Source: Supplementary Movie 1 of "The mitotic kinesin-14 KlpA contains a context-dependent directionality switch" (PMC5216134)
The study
The authors purify KlpA, a mitotic kinesin-14 motor protein from the filamentous fungus Aspergillus nidulans, made in bacteria, and use TIRF microscopy in vitro to test how it moves on microtubules in different assay geometries. There are no cells in the movie.

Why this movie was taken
It is the basic microtubule-gliding assay for the full-length motor. GFP-KlpA is held on the coverslip by its N-terminal His-tag through an anti-His antibody; it is not visible here. Taxol-stabilised microtubules labelled with TMR (red) lie on the motors in buffer with 1 mM ATP at room temperature. Each microtubule is polarity-marked: bright plus end, dim remainder including the minus end. In this geometry, surface-held motors that walk toward the minus end push microtubules plus end first, and motors that walk toward the plus end push them minus end first. Single panel, 1 frame per second, printed clock 00:00 to 01:48 (min:sec). Scale bar 5 µm.

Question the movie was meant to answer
Do the microtubules move over the motor-coated surface and, if so, which end leads and how steadily?

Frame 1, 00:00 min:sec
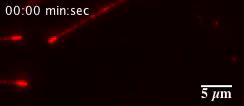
KlpA is a mitotic kinesin-14, a family whose motor heads sit at the C-terminus and whose N-terminal tail, in other members, carries a second, ATP-independent microtubule-binding site. Here the N-terminal tag tethers the GFP-KlpA molecules, so their heads should be free to bind the microtubules above and to turn ATP hydrolysis into a push along the filament. Many unseen motors probably share each microtubule, so the assay reads out ensemble direction and speed, not whether one molecule can walk processively. Taxol keeps the tubulin lattice from growing or shrinking, so a shift of a whole filament would mean transport rather than polymerisation. Kinesin-14s such as Ncd move toward the minus end, and motors doing so here would drive microtubules plus end first.

At the start, three microtubules lie in focus along the surface, as expected if motors are holding them there. Each carries a bright plus-end segment 1.5–2 µm long on a dimmer lattice that runs out of the field, so their minus ends are not visible. Two nearly parallel filaments point their plus ends into the open area, while a third, oblique one points its plus end back toward them. These differing orientations will help separate motor-driven gliding from drift or flow. One frame cannot yet show whether any filament is moving.

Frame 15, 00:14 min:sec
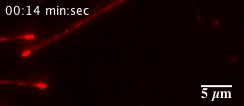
The surface-held KlpA heads are now pushing all three microtubules plus end first, so the ensemble is stepping toward the minus ends, as Ncd does. The two near-parallel filaments advance into the open area while the oblique one glides the opposite way, and small fluorescent specks on the glass stay put, so neither flow nor stage drift explains the motion. A brighter patch on the oblique lattice shifts about as far as its tip, and the bright plus-end segments keep roughly the same length, confirming transport of whole filaments rather than growth.

Each filament moves without visible reversal, but speeds differ: roughly 0.15 and 0.2 µm/s for the parallel pair, and 0.35 µm/s for the oblique one. The lower of the pair is almost still until about 00:03, creeping at 0.04 µm/s while the other two already glide, and then sets off at about 0.26 µm/s. Differences in how many active motors engage each filament, or in drag from inactive or weakly bound ones, could explain this spread. Because many motors probably act together, this persistent gliding does not show that one KlpA molecule is processive.

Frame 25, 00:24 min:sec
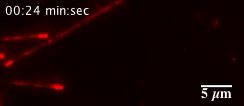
The KlpA ensemble keeps driving plus-end-leading transport, and the evidence for polarity is now stronger because the dim rear ends of both near-parallel microtubules have come into view, trailing their bright plus ends. These filaments are about 7–8 µm long, and their rear ends advance along with the tips, so they are translocating as whole units. A patch on the oblique lattice again keeps pace with its plus end.

The speeds have drawn closer, to about 0.22 and 0.26 µm/s for the parallel pair and 0.31 µm/s for the oblique filament, with no visible pause or reversal. The earlier spread was therefore at least partly variation over time, probably as each filament meets a changing mix of driving and drag-producing motors.

The upper parallel microtubule has nearly reached the oblique one without slowing noticeably. A bright segment newly entering nearby is probably the leading plus end of another microtubule, though its lattice and onward motion remain to be seen.

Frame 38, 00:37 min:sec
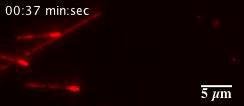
The surface-bound KlpA keeps pushing plus ends forward, and a fourth microtubule now follows the same rule. The bright segment that had just entered is indeed a leading plus end, with a dim lattice trailing it, moving at about 0.3 µm/s. It crosses the oblique filament without stopping.

The oblique microtubule's plus end has left the field and its dim minus end has come into view. That end still follows at about 0.32 µm/s, so this roughly 21 µm filament also moves as a unit, alongside the much shorter lower one at a steady 0.2 µm/s.

The upper parallel microtubule slows abruptly, from about 0.3 to only about 0.1 µm/s, at 00:27, just as its tip reaches the oblique lattice. Its rear half slows by the same amount, and the whole filament creeps like this until about 00:36. The crossing filament may obstruct the tip or keep it from motors on the glass, but a local patch of fewer active motors could do the same. It does not reverse, and by 00:37 it is picking up again, so the ensemble still pushes in one direction.

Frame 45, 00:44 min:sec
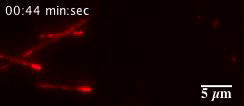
The upper microtubule gets past its slow phase and crosses the oblique one, so the obstruction, if there was one, was temporary and the KlpA ensemble could overcome it. Its plus end and rear end both advance at about 0.5 µm/s, the fastest gliding so far. The oblique filament glides the opposite way, at about 0.33 µm/s, so it cannot be carrying the upper one forward.

The plus-end segment loses at least a third of its brightness as it crosses and is still dim at 00:44, probably because the tip climbs over the other lattice and rises slightly out of the TIRF excitation layer. Such lifting could free the microtubule from some drag-producing motors and explain the speed-up, but a patch of more active motors further on could do the same.

The fourth microtubule keeps its pace of about 0.3 µm/s and the lower one quickens to nearly 0.3. All four still lead with their plus ends, so encounters and local conditions change KlpA's gliding speed but not its minus-end-directed sense.

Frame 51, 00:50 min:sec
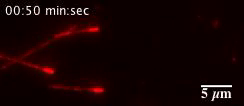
The KlpA ensemble keeps all four microtubules gliding plus end first, and their speeds have converged. The upper filament eases to about 0.4 µm/s at both ends, the oblique one's minus end also retreats at about 0.4, and the fourth and lower ones reach about 0.35. The lower filament, touching no other, also quickens, so contact between filaments cannot be the general cause of faster gliding.

The upper microtubule's plus end regains its brightness beyond the crossing, supporting the idea that it rode over the other lattice and then settled back onto the motors. Its rear half now nearly merges with the oblique filament in an antiparallel overlap, and the whole filament curves gently, as a flexible polymer can when pushed at several points. The two slide past each other without stalling. Cells use some kinesin-14s to crosslink such overlaps, but here motors on the glass suffice, and neither filament shows signs of being tethered to the other.

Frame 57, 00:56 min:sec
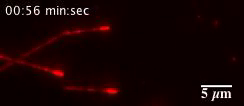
The surface-held KlpA ensemble has drawn the upper and oblique microtubules apart along their antiparallel overlap. The oblique minus end retreats at roughly 0.4 µm/s while the upper filament advances at about 0.3, until their trailing minus ends sit almost end to end, with little or no overlap left. Neither filament drags the other back or stalls as they part, so any crosslinking between them was too weak or brief to resist the motors on the glass. The upper filament is now straighter, and the remaining bend in the joined outline is mostly the junction of two microtubules.

Speeds diverge again. The lower microtubule accelerates from about 0.3 to 0.4–0.5 µm/s, its rear end following, while the fourth slows from nearly 0.4 to below 0.2. Opposite changes in the same buffer argue against a shared cause such as ATP depletion or warming, and favour local differences in driving and drag-producing motors. All visible leading ends are still plus ends, with no reversals.

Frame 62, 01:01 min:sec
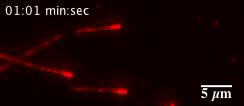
The KlpA ensemble now fully separates the upper and oblique microtubules. Their minus ends part at about 00:59 and are roughly 2.5 µm apart by 01:01, confirming that the earlier bend was a junction of two filaments. The freed upper microtubule, about 7 µm long, keeps gliding plus end first at roughly 0.35 µm/s with its rear end following. The oblique filament withdraws more slowly, at only about 0.1–0.2 µm/s. Since the two no longer touch, this slowing cannot be tension between them; more drag or fewer active motors beneath the oblique filament is likelier, perhaps with resistance where the fourth crosses it.

The fourth microtubule recovers to about 0.3 µm/s while the lower one eases back to a similar pace, so both earlier speed changes were temporary. Neither reverses. Another bright segment enters from the lower edge, probably a fifth microtubule's plus end, but its lattice is not yet visible, so its polarity is unconfirmed.

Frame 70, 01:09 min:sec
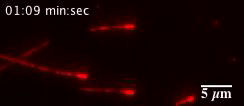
The KlpA ensemble keeps pushing plus ends forward, but the lower microtubule almost stops again, as it had in the first seconds of the movie. Both its ends creep at about 0.02 µm/s from 01:03 to 01:07, then move on at about 0.3 without reversing. The upper filament hesitates too, hardly moving between 01:06 and 01:08, after gliding at about 0.4 µm/s. The fourth holds about 0.3 µm/s through those same seconds, so ATP has not run out. Local causes are likelier, such as a few inactive or tightly bound KlpA molecules holding a short filament until they let go or the driving motors pull past them.

The oblique microtubule's minus end recovers to about 0.3 µm/s while the fourth still crosses it, so that crossing is not enough to explain its earlier slowing. The fourth's front bends onto a new heading, probably because successive motors catch its flexible leading tip off axis.

The fifth microtubule advances at about 0.4 µm/s with dimmer lattice starting to show behind its bright tip, supporting plus-end-leading transport here too.

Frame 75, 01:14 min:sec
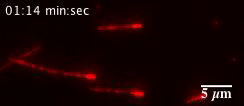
The KlpA ensemble again drives every visible microtubule plus end first. The lower filament has fully recovered from its near-pause: both ends advance at about 0.3 µm/s. That fits drag that was local and has been released, rather than lasting damage to the motors. The upper filament moves at about 0.25 µm/s, the fourth at 0.27, and the oblique one's minus end retreats at 0.3.

The fourth microtubule's dim minus end enters the field around 01:12–01:13, making it about 14 µm long. The fifth also shows its dim rear end and is only about 3–3.5 µm long, which confirms its polarity. It is the fastest, at about 0.4 µm/s, although its tip becomes hidden by the scale label.

The 7, 14 and 21 µm filaments therefore glide at similar speeds, as expected when many motors engage each one; surface-held Ncd motors likewise glide microtubules at a speed independent of length [PMC5992172]. The fifth may be faster because fewer dragging heads hold it, but one filament cannot establish that.

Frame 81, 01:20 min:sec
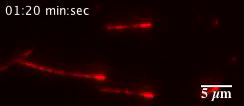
The KlpA ensemble keeps up plus-end-first transport without a reversal. The upper, fourth and lower microtubules average nearly the same pace, about 0.25 µm/s, but the upper one dips to about 0.13 µm/s between 01:16 and 01:19 before recovering to over 0.3. The fourth and lower filaments show no such dip, so the drag on the upper one was again brief and local. The lower filament's rear keeps up with its tip, so the drag behind its near-pause has not returned. The fifth still leads at about 0.4 µm/s, its bright tip now partly visible through the scale label, though why it is faster remains a guess.

The fourth microtubule stays bowed as it advances, its lattice following the path its tip took. This suggests that motors spaced along its length hold it to the glass and guide the rear. Its minus end has been drawn up to the oblique filament and has almost cleared the crossing.

The oblique filament's own minus end retreats unevenly, averaging about 0.2 µm/s, and tilts slightly while looking brighter. Perhaps a short, weakly held tail is swinging and settling closer to the surface, but its faint end makes this uncertain.

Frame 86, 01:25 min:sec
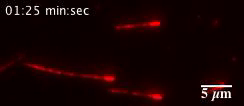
The KlpA ensemble carries the fourth microtubule clear of the oblique one, and neither filament shows a lasting attachment to the other. The fourth's minus end leaves the crossing at about 01:22 with no stall or recoil, and a dark gap then widens behind it. Both its ends advance at about 0.3 µm/s, only slightly faster than before, so the crossing had added little resistance. The oblique filament's minus end meanwhile retreats the opposite way at roughly 0.35 µm/s, and its tail fades again. The earlier brightening was therefore temporary, which weakens the idea that the tail had settled stably onto the glass.

The upper and lower microtubules also glide at about 0.3 µm/s, their rear ends keeping pace. The fifth passes behind the scale bar, which hides its tip in part, so its speed over these few seconds cannot be read reliably; it still moves plus end first. No filament reverses.

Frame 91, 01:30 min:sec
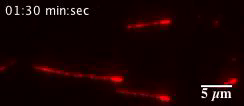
The KlpA ensemble keeps every microtubule gliding plus end first. The fifth filament's bright plus end emerges from behind the scale bar and advances at about 0.35 µm/s, slower than the 0.4 µm/s or more it showed on entering and now close to the upper filament's pace. Its short length has not changed, so fewer dragging heads alone cannot explain its earlier lead; a favourable patch of motors would fit as well.

The upper microtubule holds about 0.33 µm/s, while the fourth and lower ones ease to about 0.25. Filaments in the same buffer still vary independently, which again points to local motor engagement. The fourth holds its gentle bow, and its speed is little changed now that the crossing is behind it, so that contact had imposed little drag. The oblique filament's minus end retreats at roughly 0.25 µm/s and is close to leaving the field. None stalls or reverses.

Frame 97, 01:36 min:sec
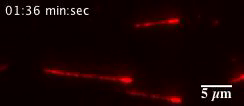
The KlpA ensemble keeps stepping toward the minus ends, so every microtubule still glides plus end first, most of them at about 0.2–0.3 µm/s. The upper filament eases from about 0.33 to about 0.2 µm/s at both ends, while the lower one quickens slightly to about 0.3. The fifth advances at about 0.35 µm/s before its plus end reaches the field edge at about 01:33, only slightly faster than the lower one. Its short length alone therefore does not set its speed, and changing local motor engagement fits better.

The fourth microtubule, steady at about 0.26 µm/s, straightens as its rear leaves the curved stretch of its path. This supports the earlier view that motors along its length guide the rear where the tip went. Its plus end stays beside the lower filament's tail without visible contact. The oblique filament's minus end, retreating at roughly 0.2 µm/s, has almost left the field.

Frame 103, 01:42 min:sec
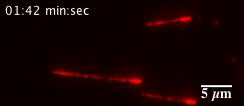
The KlpA ensemble keeps stepping toward the minus ends, and the remaining microtubules all glide plus end first, with no pause or reversal. The upper filament recovers from about 0.2 to a very even 0.33 µm/s. A brighter patch in its rear half keeps its distance from both ends, again showing that the whole lattice moves. The lower filament quickens to about 0.4 µm/s while the fourth stays near 0.25. These neighbours share buffer and heading, so the difference again points to local motor engagement, not ATP supply.

The lower filament's rear, which had lain beside the fourth's plus end, now draws level with and just past it. The fourth neither speeds up nor bends toward it, so no crosslink between them is apparent.

The minus ends of the oblique and fifth microtubules leave at opposite field edges at about 01:40–01:42. The fifth's rear goes at roughly 0.4 µm/s, so it follows its plus end out without stalling.

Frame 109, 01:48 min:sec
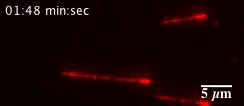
The KlpA ensemble is still stepping toward the minus ends as the movie closes, so the three remaining microtubules all glide plus end first without pausing or reversing. The upper filament quickens modestly to about 0.4 µm/s at both ends, while a speck on the glass just ahead of it stays put. The lower one holds nearly 0.4 µm/s as its plus end reaches the field edge, and the fourth stays near 0.25. The lower filament's rear therefore pulls clear of the fourth's plus end, and the widening gap, with no recoil or deflection, again argues against a crosslink between them.

Over 108 s, speed varied and the lower and upper filaments each nearly stopped for a few seconds, yet every filament whose polarity could be read led with its plus end. Many KlpA heads held by the N-terminus thus give robust minus-end-directed motility. With the tail tethered, this assay cannot show how single KlpA molecules move when that tail is free to bind microtubules.

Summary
KlpA molecules held to the glass by their N-terminus bind microtubules with their free C-terminal heads and use ATP to push them. Because the heads step toward minus ends, each microtubule glides with its bright plus end in front. By 00:14 three filaments were moving, two one way and an oblique one the opposite way, while specks on the glass stayed put. A fourth entered by 00:24 and a fifth around 01:01. Rear ends followed tips and lengths held, so whole filaments were transported rather than growing.

Speeds were mostly 0.2–0.4 µm/s. The upper filament dropped to about 0.1 µm/s from 00:27 to 00:36 on meeting the oblique one, crossed it at about 0.5 µm/s by 00:44, and parted from it at about 00:59. The lower one was almost still at 00:00–00:03 and again at 01:03–01:07, and the upper one hesitated at 01:06–01:08, while the fourth kept gliding; both recovered. Three filaments were still gliding at 01:48. The local, independent speed changes probably reflect shifting numbers of driving and dragging motors.

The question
Yes, the microtubules move, and the plus end leads. The movie answers this clearly for the five filaments that can be followed: the 00:00, 00:44 and 01:09 frames show bright ends leading in opposing directions past fixed specks, and 01:25 and 01:48 show dim rear ends following. In a companion movie with plus-end-directed kinesin-1, bright ends trail instead, so the polarity marks and geometry read as intended. Surface-held KlpA is therefore minus-end-directed as an ensemble.

Steadiness is answered partly. Direction never reversed, and the upper, lower and fourth filaments each averaged about 0.27–0.28 µm/s while in view, but speed fluctuated over seconds and two filaments nearly stopped for 2–4 s at a time. Five filaments in one field cannot give a population speed. Nor does the movie show whether a single KlpA is processive, or which way it moves with its tail free.

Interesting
1. The near-stops of the lower (01:03–01:07) and upper (01:06–01:08) filaments were probably local, because the fourth held about 0.3 µm/s through the same seconds. A few inactive or tightly bound KlpA heads may have acted as a brake. Confidence is moderate. Varying motor density, or mixing in ATPase-dead KlpA, should change pause frequency; imaging GFP-KlpA beneath the filament could locate the brake.

2. Filaments about 7 and 14 µm long averaged nearly the same speed, suggesting that ensemble speed depends little on motor number here, as reported for surface-held Ncd [PMC5992172]. The short fifth filament was faster at first, about 0.4 µm/s, but later close to the others. Confidence is low, with so few filaments. Plotting speed against length for many microtubules at several motor densities would test it.

3. The upper and oblique filaments slid through an antiparallel overlap and separated without visible tethering (00:50–01:01). With the tails held on the glass, KlpA may be unable to crosslink microtubules, or surface motors may simply overpower weak links. The absence of tethering is fairly clear; its cause is a guess. Adding soluble full-length or tailless KlpA and watching overlaps would distinguish these.

